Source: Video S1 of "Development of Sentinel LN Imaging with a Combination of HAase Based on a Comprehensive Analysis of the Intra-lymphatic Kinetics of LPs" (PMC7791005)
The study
The authors make liposomes (LPs, lipid nanoparticles) of different sizes and surface charges, inject them into mice, and follow how they travel through the lymphatic system and which lymph node cells take them up.

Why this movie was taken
It is one of a pair of intravital confocal recordings comparing neutral and anionic LPs. By file order this one should be neutral LPs, but no label in the frames confirms it. Green is CD11c-EYFP, a reporter generally marking dendritic cells and some macrophages. Red is sulforhodamine B, which the paper uses as an aqueous marker carried by the LPs. Single panel: a volume view inside a box with unlabelled tick marks. The printed clock runs from 0:00:00 to 0:19:50 (h:min:s), 120 frames, so about 10 s apart. The exact node, region, injection site, injection time and scale are not given in the main text.

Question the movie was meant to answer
Does the liposome signal in the lymph node change over about 20 min, and if so where, how fast, and in what relation to the green cells?

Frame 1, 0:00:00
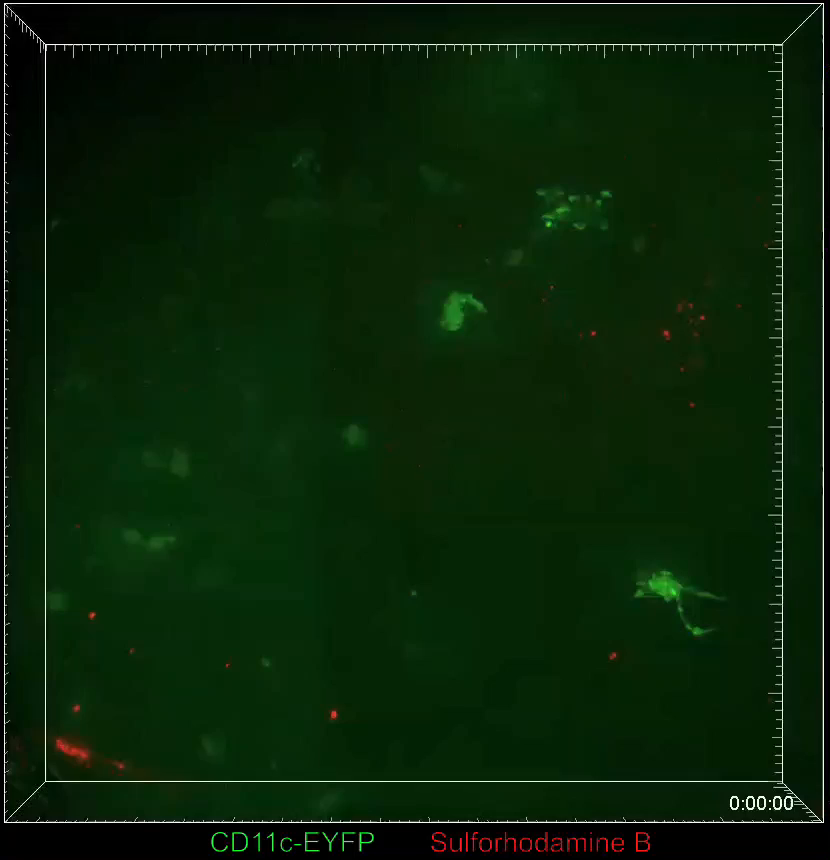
A lymph node filters the lymph draining from a tissue. Incoming fluid normally enters the subcapsular sinus beneath the capsule, then percolates through cortical and medullary sinuses, where macrophages and dendritic cells sample what it carries. Liposomes injected into tissue can ride this flow, and their size and charge influence whether they drain, pass through or are captured. The experiment asks whether neutral liposomes arrive, spread or enter CD11c-EYFP cells over 20 minutes, and this opening view is the baseline before they are injected under the skin.

At the start, the node region holds few strongly reporting cells. One extends long, thin, branched processes, as a dendritic cell does when probing its surroundings; another is compact with a single hooked arm. A third site is a cluster of bright fragments, perhaps one cell's processes cut by the optical planes or several small cells. Fainter bodies are probably deeper or weaker-expressing cells.

The sulforhodamine B channel is not empty: it shows scattered puncta, a loose group away from the brightest cells, and an elongated streak at one edge. None of this can be cargo from the coming injection. It is probably autofluorescence, for example from macrophages, which are autofluorescent in lymph nodes and skin (PMC4358226, PMC9619110), or dye left from earlier handling. These sites are a background against which new marker must be judged.

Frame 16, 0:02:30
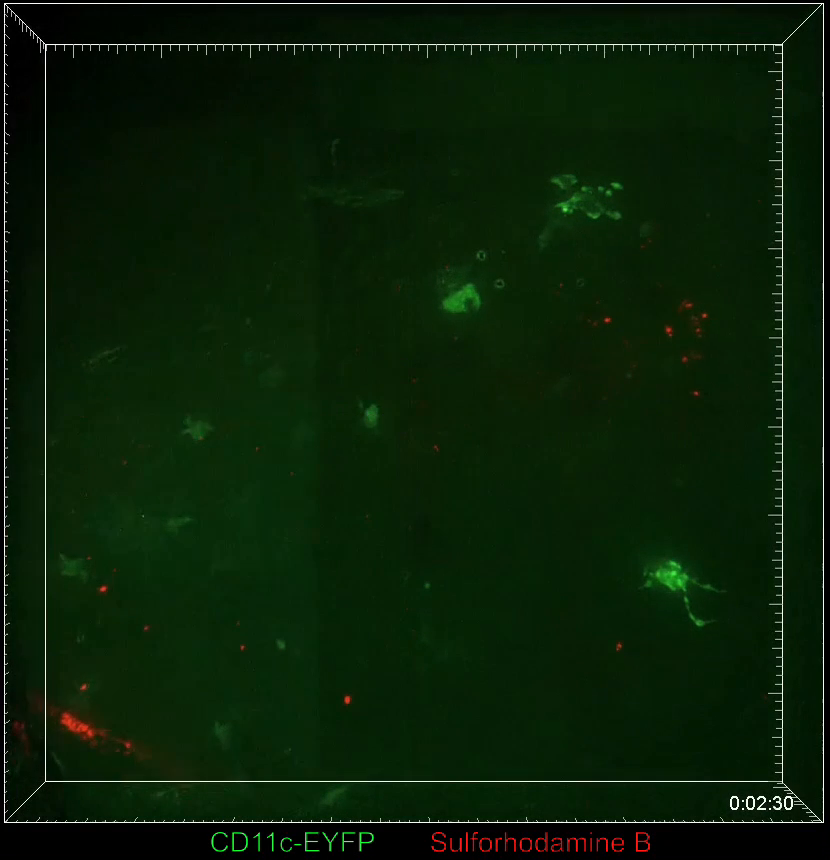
The node is still at baseline, and this stretch ends with the injection itself: a caption at 2:10 and 2:20 announces subcutaneous injection of neutral liposomes carrying sulforhodamine B. The stationary puncta seen until then therefore cannot be this cargo. They keep nearly the same arrangement, and no bright particles come and go between recordings before the injection, so lymph carries no visible particles yet. Autofluorescent cell contents remain the likeliest source.

From 2:10, puncta and CD11c-EYFP cells shift together, unequally across the field, and the diffuse EYFP background starts to dim. The timing points to the injection tugging the tissue and changing the optical plane, not to cell migration or lymph flow. The edge streak becomes brighter and grainier in the same moments, which the shift into better focus explains without any delivery.

The branched CD11c-EYFP cell keeps its long processes, while the compact cell's arm looks more tucked in. It may have retracted before the injection, since its outline had already changed by 2:00. Several weakly reporting bodies now show short, star-like projections, consistent with dendritic cells. A faint punctum overlaps one weak cell, but it was there before any liposomes were given and so is not evidence of uptake.

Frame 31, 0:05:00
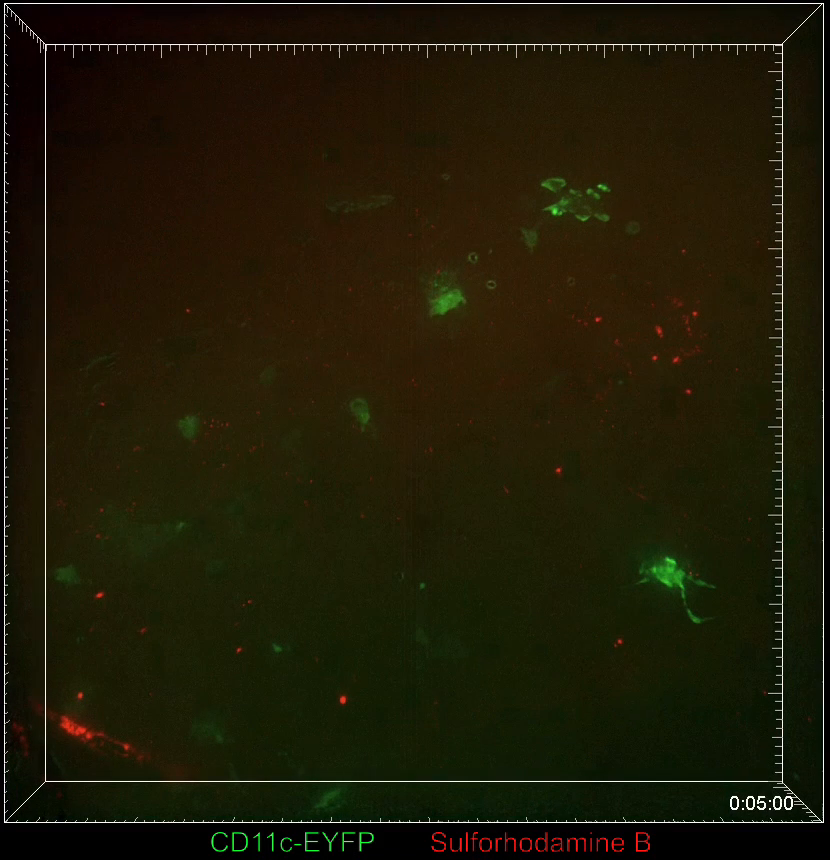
Liposome cargo reaches the node within about a minute of the injection. Single bright particles first appear at 2:40, and from about 3:00 a diffuse sulforhodamine B haze rises, reaching nearly the whole field by 3:20 to 4:00 and deepening through 5:00. It is strongest around the compact CD11c-EYFP cell and weakest around the branched cell, where part of it may be out-of-focus light. The older puncta and edge streak brighten little, so a simple gain change is unlikely. The haze probably reports liposomes too small to resolve, or released dye, carried in lymph.

Larger marker particles come and go between recordings, most abundantly at 3:10 to 3:20 as the first cargo arrives; none did so before the injection. They often form short chains: a row of four lies beside a weak CD11c-EYFP cell at 4:10 and is gone by 4:20. Such a chain could be several particles in a channel, or one imaged repeatedly as it moved. One punctum appears by 3:40 and stays in place through 5:00, suggesting arrest or capture outside any bright reporter cell.

The compact CD11c-EYFP cell loses its hooked outline and flattens into a broader shape, and the weak cell rounds up, while the branched cell keeps its processes. None visibly accumulates the marker.

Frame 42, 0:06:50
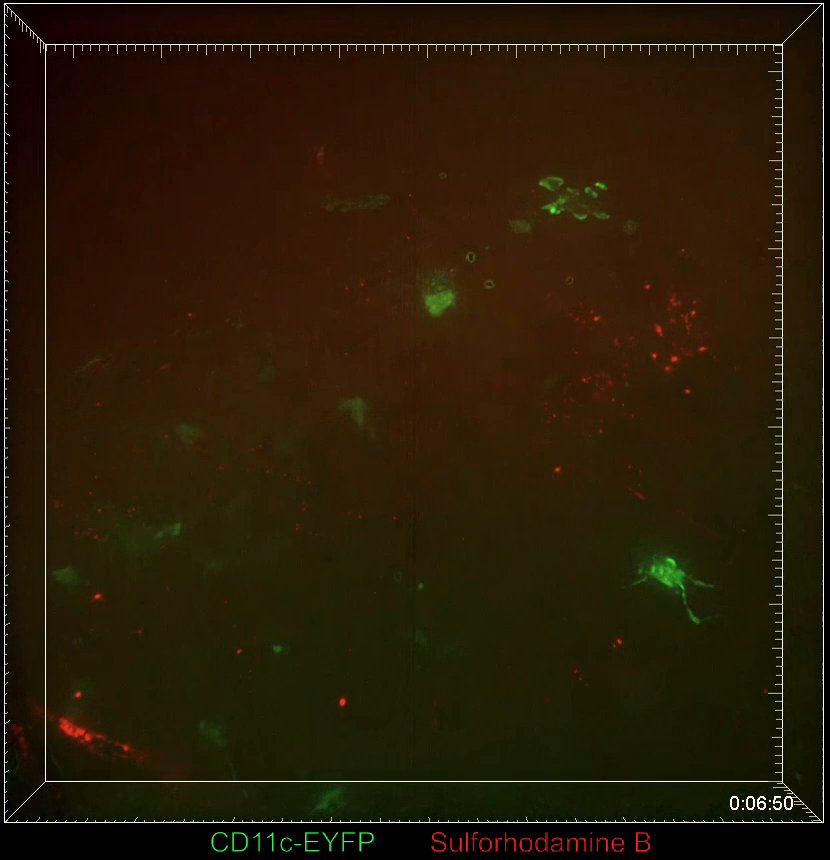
The node is still taking in marker, and some is now being retained at particular sites. The sulforhodamine B haze deepens gradually over the upper and middle tissue while the edge streak and several established puncta change little, which strengthens the case for continued lymph delivery over a uniform gain change.

The loose group of puncta gains members, and from about 6:00 a second cluster of fine puncta builds beside it, clearest at 6:50. Because these sites persist and fill in, they probably mark capture, perhaps in endosomes of unlabelled sinus macrophages, though liposomes stuck to sinus walls or matrix would look similar. By contrast, a few particles in the middle of the field at 5:40 are gone by 6:00, as expected of cargo passing in lymph.

Two weak CD11c-EYFP cells reshape: one near the fragment cluster flattens, and another broadens into a triangle. The branched cell holds its processes. Neither the bright nor the weak cells clearly fill with marker, so accumulation remains mostly outside them.

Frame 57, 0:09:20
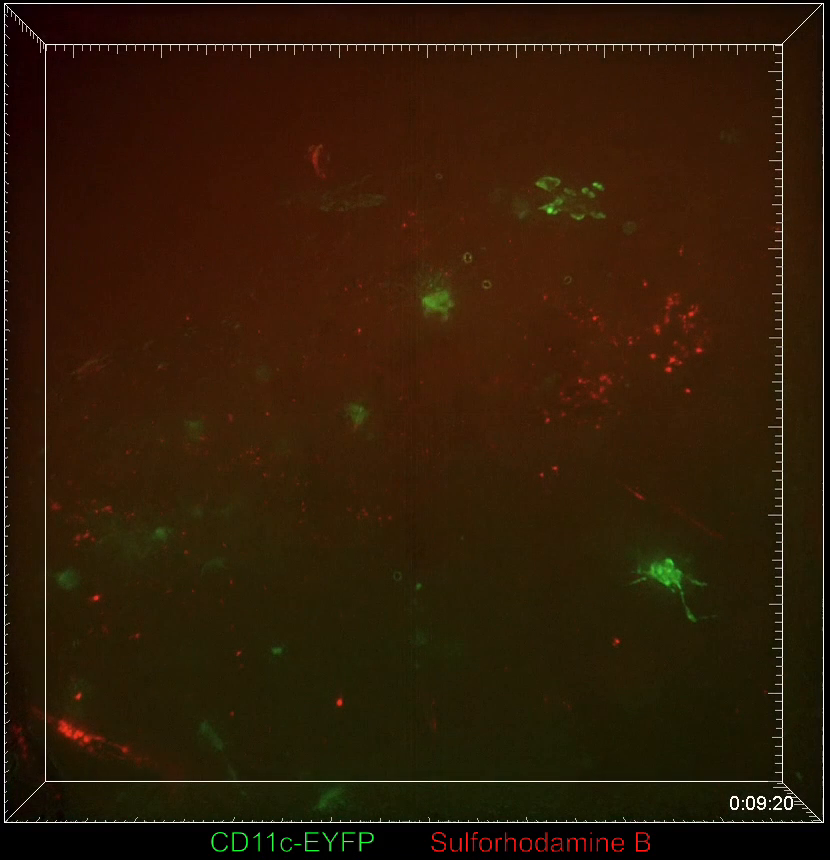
Marker delivery continues, and the node is now retaining it at more places. The sulforhodamine B haze deepens steadily over the upper and middle tissue. A curved, elongated structure there, barely marked at 6:50, brightens progressively from about 7:20 and holds its position. It is probably a cell or a stretch of sinus wall loading with marker; its gradual gain does not fit a particle passing by. The younger of the two neighbouring clusters also fills in and brightens, supporting capture, while the edge streak changes little. A short chain of particles beside the compact CD11c-EYFP cell at 8:00 has largely gone by 8:30, so transit and retention still coexist.

From about 8:00 that compact cell pushes out small, blunt protrusions, and the triangular weak cell draws into a more compact body, probably both cytoskeletal remodelling. A trace of marker at the weak cell's lower tip could be contact or just overlap in depth. The branched cell stays anchored, with no clear uptake.

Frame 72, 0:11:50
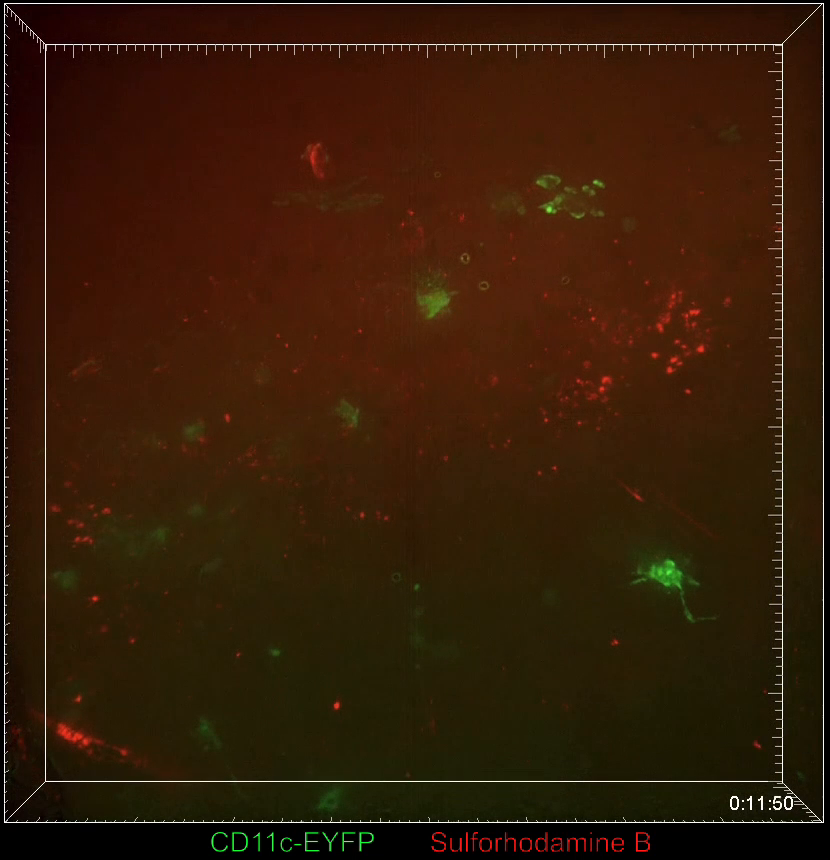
The node keeps receiving marker, and capture is spreading from a few sites to a broader set. Sulforhodamine B haze deepens a little further, while the two neighbouring clusters brighten, and fine puncta and local haze begin to fill the gap between them. They may be parts of one loading region, probably a patch of sinus lined by unlabelled macrophages. The curved structure thickens as well as brightens, consistent with a cell or sinus wall still loading. A new patch of faint marker with a few puncta builds up near the compact CD11c-EYFP cell from about 10:40 and persists. The edge streak, which was there before the injection, changes little, so it is probably not a site of liposome capture.

The compact cell pushes a broad, pointed foot to one side by 10:40, then draws it back by 11:50 into a wedge. Its body stays in place, so this looks like probing rather than migration. The weak cell below it elongates, and the branched cell stays anchored. Marker lies near the reporter cells, but none visibly fills with it.

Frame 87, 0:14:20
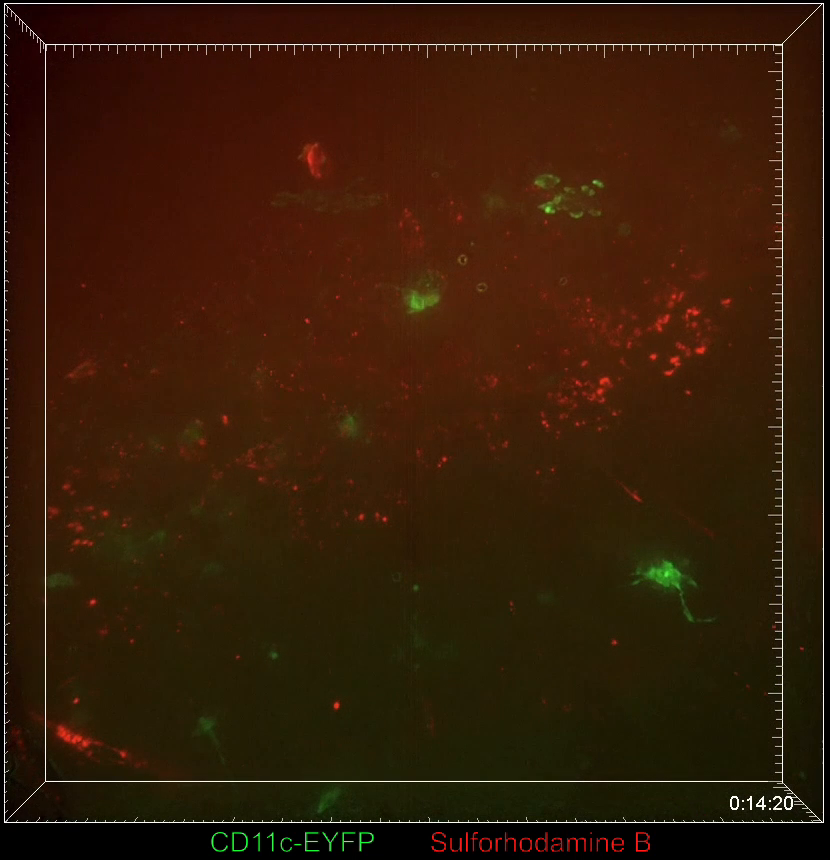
Retention now outpaces any visible rise in free marker: the sulforhodamine B haze changes little, while captured puncta multiply and brighten. The gap between the two neighbouring clusters fills further, supporting one continuous loading region. Fine puncta also accumulate across the middle of the field to the opposite side, so the loaded sites begin to form a broad, patchy band near the haze's border. This is probably a sinus lined by unlabelled macrophages, although a tilted optical volume crossing a thin layer could look similar. A short chain of particles in the darker tissue appears at 12:20 and is gone by 12:30, so some cargo still passes through.

The compact CD11c-EYFP cell changes from a wedge to a broad block by 13:00, then gathers into a dense body with faint, fine processes by 14:20. Its body also shifts sideways by about a third of its width relative to small structures beside it, so it has probably begun to crawl as well as remodel. The weak cell below it rounds up, while the branched cell stays anchored. Marker now borders and overlaps one weak cell on the far side, but contact, uptake and overlap in depth cannot be distinguished.

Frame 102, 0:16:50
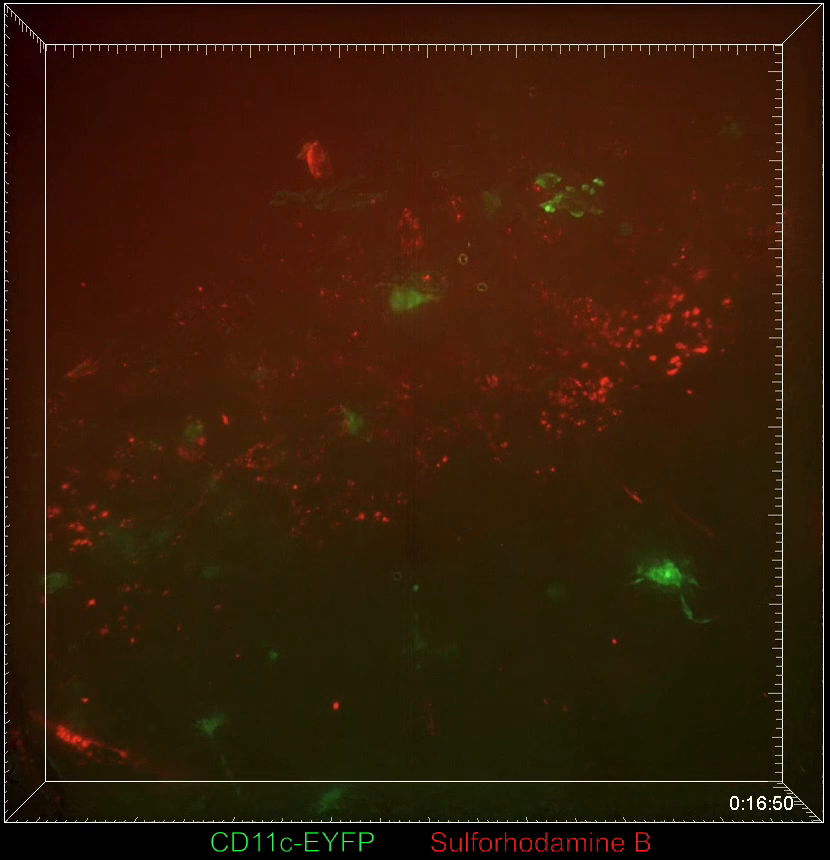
The node is now mainly consolidating marker it has already captured. The sulforhodamine B haze changes little, while the joined clusters keep their positions and fill in modestly, as expected if cargo is concentrating in fixed cells or sticking to a sinus wall. Near the compact CD11c-EYFP cell, scattered puncta condense into two persistent groups; the larger begins to trace an elongated outline, probably an unlabelled cell with filling endosomes.

The compact cell spreads from its dense body by about 15:10, extends a tapering process to one side by 16:00, then thickens into a blunt wedge by 16:50. Its body advances by more than a third of its width while small structures beside it stay put, so it is probably crawling as it reshapes. It moves away from a faint, granular EYFP patch that keeps its place, probably a second, weakly reporting cell.

From about 15:40 marker gathers closer to reporter cells. One punctum brightens at the margin of the fragment cluster; another appears within the faint patch and reaches a steady brightness by about 16:30. Both persist, favouring capture over passing cargo. The second may lie inside the weak cell or only overlap it in depth, so uptake remains unproven. The compact and branched cells do not visibly fill.

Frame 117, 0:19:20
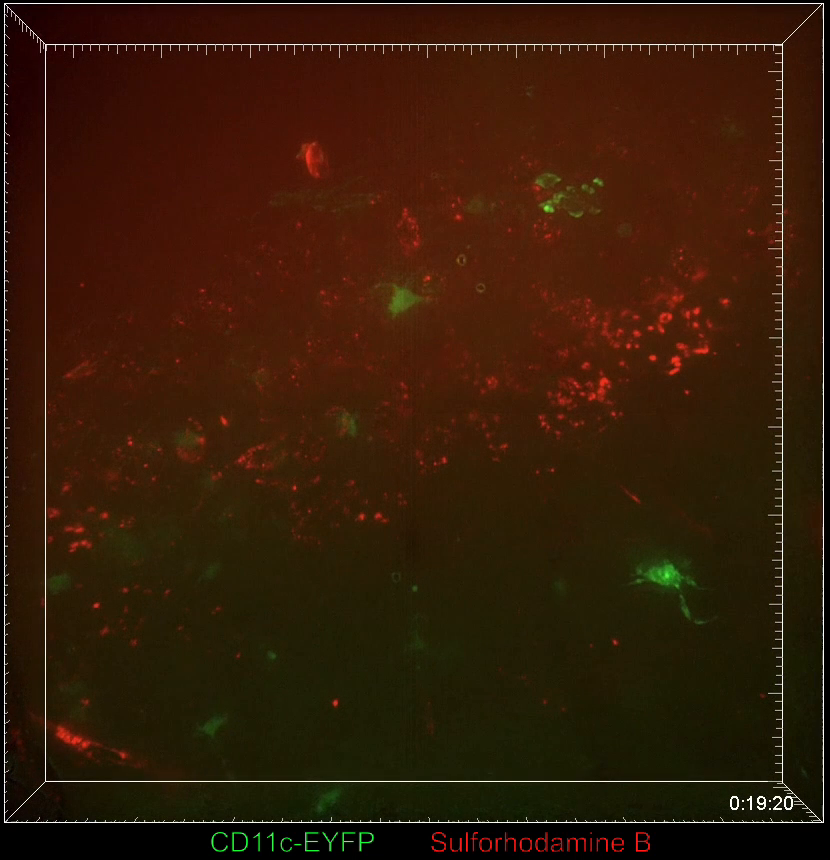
The node is still sorting captured marker into fixed sites, and some of these now look like individual loaded cells. Near the compact CD11c-EYFP cell, sulforhodamine B puncta line an oval outline around a darker centre, as expected if endosomes fill an unlabelled cell's cytoplasm around its nucleus. A similar loop sharpens in the band across the middle of the tissue. Within the brightest loading region, one site rounds into a clear ring by about 18:30 and persists; it could be a large vesicle with marker at its rim or several puncta arranged in a circle. Fine puncta increase modestly elsewhere in the band, and a small group gathers beside the fragment cluster, but the haze and edge streak barely change.

The compact cell narrows by 18:00, then spreads into a triangle. Its body advances only slightly further, so its crawling has slowed. The bright punctum beside it keeps its tissue position with the faint EYFP patch as the compact cell shifts, so it probably does not belong to that cell. The fragment cluster keeps marker at its margin without filling, and the branched cell stays anchored. Since the injection, retention has therefore built over minutes, mostly outside strongly reporting cells; brief or dim uptake by them cannot be excluded.

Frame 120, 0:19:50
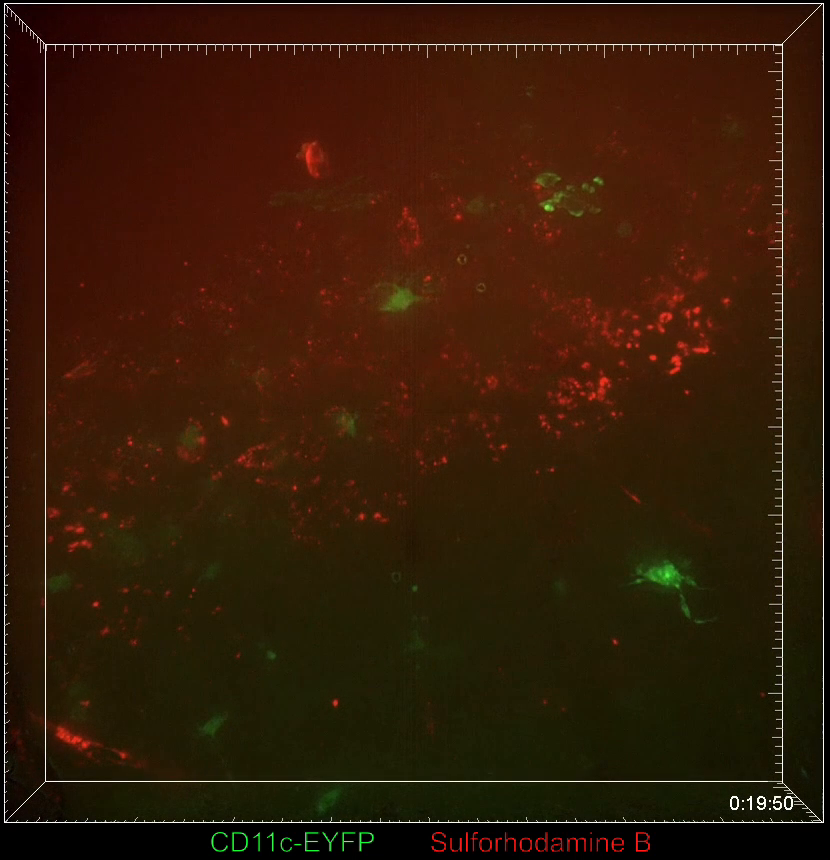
The node holds its captured liposome marker in place through these last 30 seconds. The sulforhodamine B haze, the ring-like site and the oval outlines persist almost unchanged, as expected for cargo lodged in fixed cells or on sinus walls, where filling shows over minutes rather than seconds.

The compact CD11c-EYFP cell flattens slightly from its triangle while staying in place, and the branched cell is unchanged; neither fills with marker. The best candidate for uptake by a reporter cell is the weak cell across the tissue, whose EYFP-bearing body has marker along its margin. That could be peripheral endosomes, or a loaded neighbour above or below it.

The movie therefore shows marker entering the node within about a minute of subcutaneous injection and then building up over the following minutes in a patchy band, probably of unlabelled sinus macrophages. It does not establish those cells' identity or whether the liposomes remain intact.

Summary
A lymph node filters lymph through sinuses whose lining cells can capture particles. The first two minutes are a baseline: stationary puncta and an edge streak already show in the sulforhodamine B channel, probably as autofluorescence. A caption then marks subcutaneous injection of neutral liposomes at 2:10 to 2:20, and the tissue shifts. Passing particles appear at 2:40 and diffuse haze from about 3:00, probably liposomes or released dye arriving in lymph. From 6:00 marker accumulates at fixed sites, and a curved structure loads from about 7:00. The haze levels off at about 12:00, but captured puncta go on increasing almost to the end and join into a patchy band near its border, probably sinus macrophages without strong EYFP. By 19:20 some puncta outline apparent individual cells.

The branched CD11c-EYFP cell stays anchored. The compact cell mostly probes until 11:50, then shifts by nearly a body width by 18:00 while small structures beside it hardly move, so it probably crawls as well.

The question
The movie answers this largely. Liposome marker reaches the node within about a minute of injection. Near the compact cell the haze reaches half its final level by about 5:20, and most of it by 11:40; around the branched cell it is much weaker and levels off by about 7:00. Retained puncta build more slowly, over the whole quarter hour that follows arrival. No flow speed can be given without a scale, and dye release could contribute to the haze.

Most retained marker lies outside strongly reporting cells. The bright punctum near the compact cell keeps its tissue position as that cell moves on; it lies within a faint EYFP patch, so a weak cell there, and another across the tissue with marker along its margin, remain possible uptake sites. The companion recording of anionic liposomes shows dense cell-sized capture within two minutes of its injection caption. By 19:50 bright marker covers about half its field, against about 1% here, so neutral liposomes are retained sparsely, if display settings and regions are comparable.

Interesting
1. The compact CD11c-EYFP cell apparently moves, while the branched one stays put. They may be a patrolling dendritic cell and a resident cell. I am fairly confident of the movement, but not of the identities. Tracking in depth against a structural reference, with dendritic cell and macrophage markers, would test this.

2. Diffuse marker has an oblique border, with captured cargo concentrated near it and the branched cell beyond it. In other mouse nodes, injected dextran collects in a narrow zone where the subcapsular sinus meets the medullary sinus, held by medullary sinus macrophages (PMC9251010). This band could be such a zone. My confidence is low to moderate, since a tilted optical volume could look similar. Labelling sinus endothelium, collagen and macrophages, then injecting tracers of different sizes, would test it.

3. Some captured marker forms oval outlines and, in the densest region, ring-like sites. The ovals could be endosomes around a nucleus, and the rings large vesicles with marker at their rims. Confidence is moderate for the ovals and low for the rings. High-resolution imaging with macrophage, nuclear and lysosomal labels could test both, and a separate lipid label would show whether liposomes remain intact.

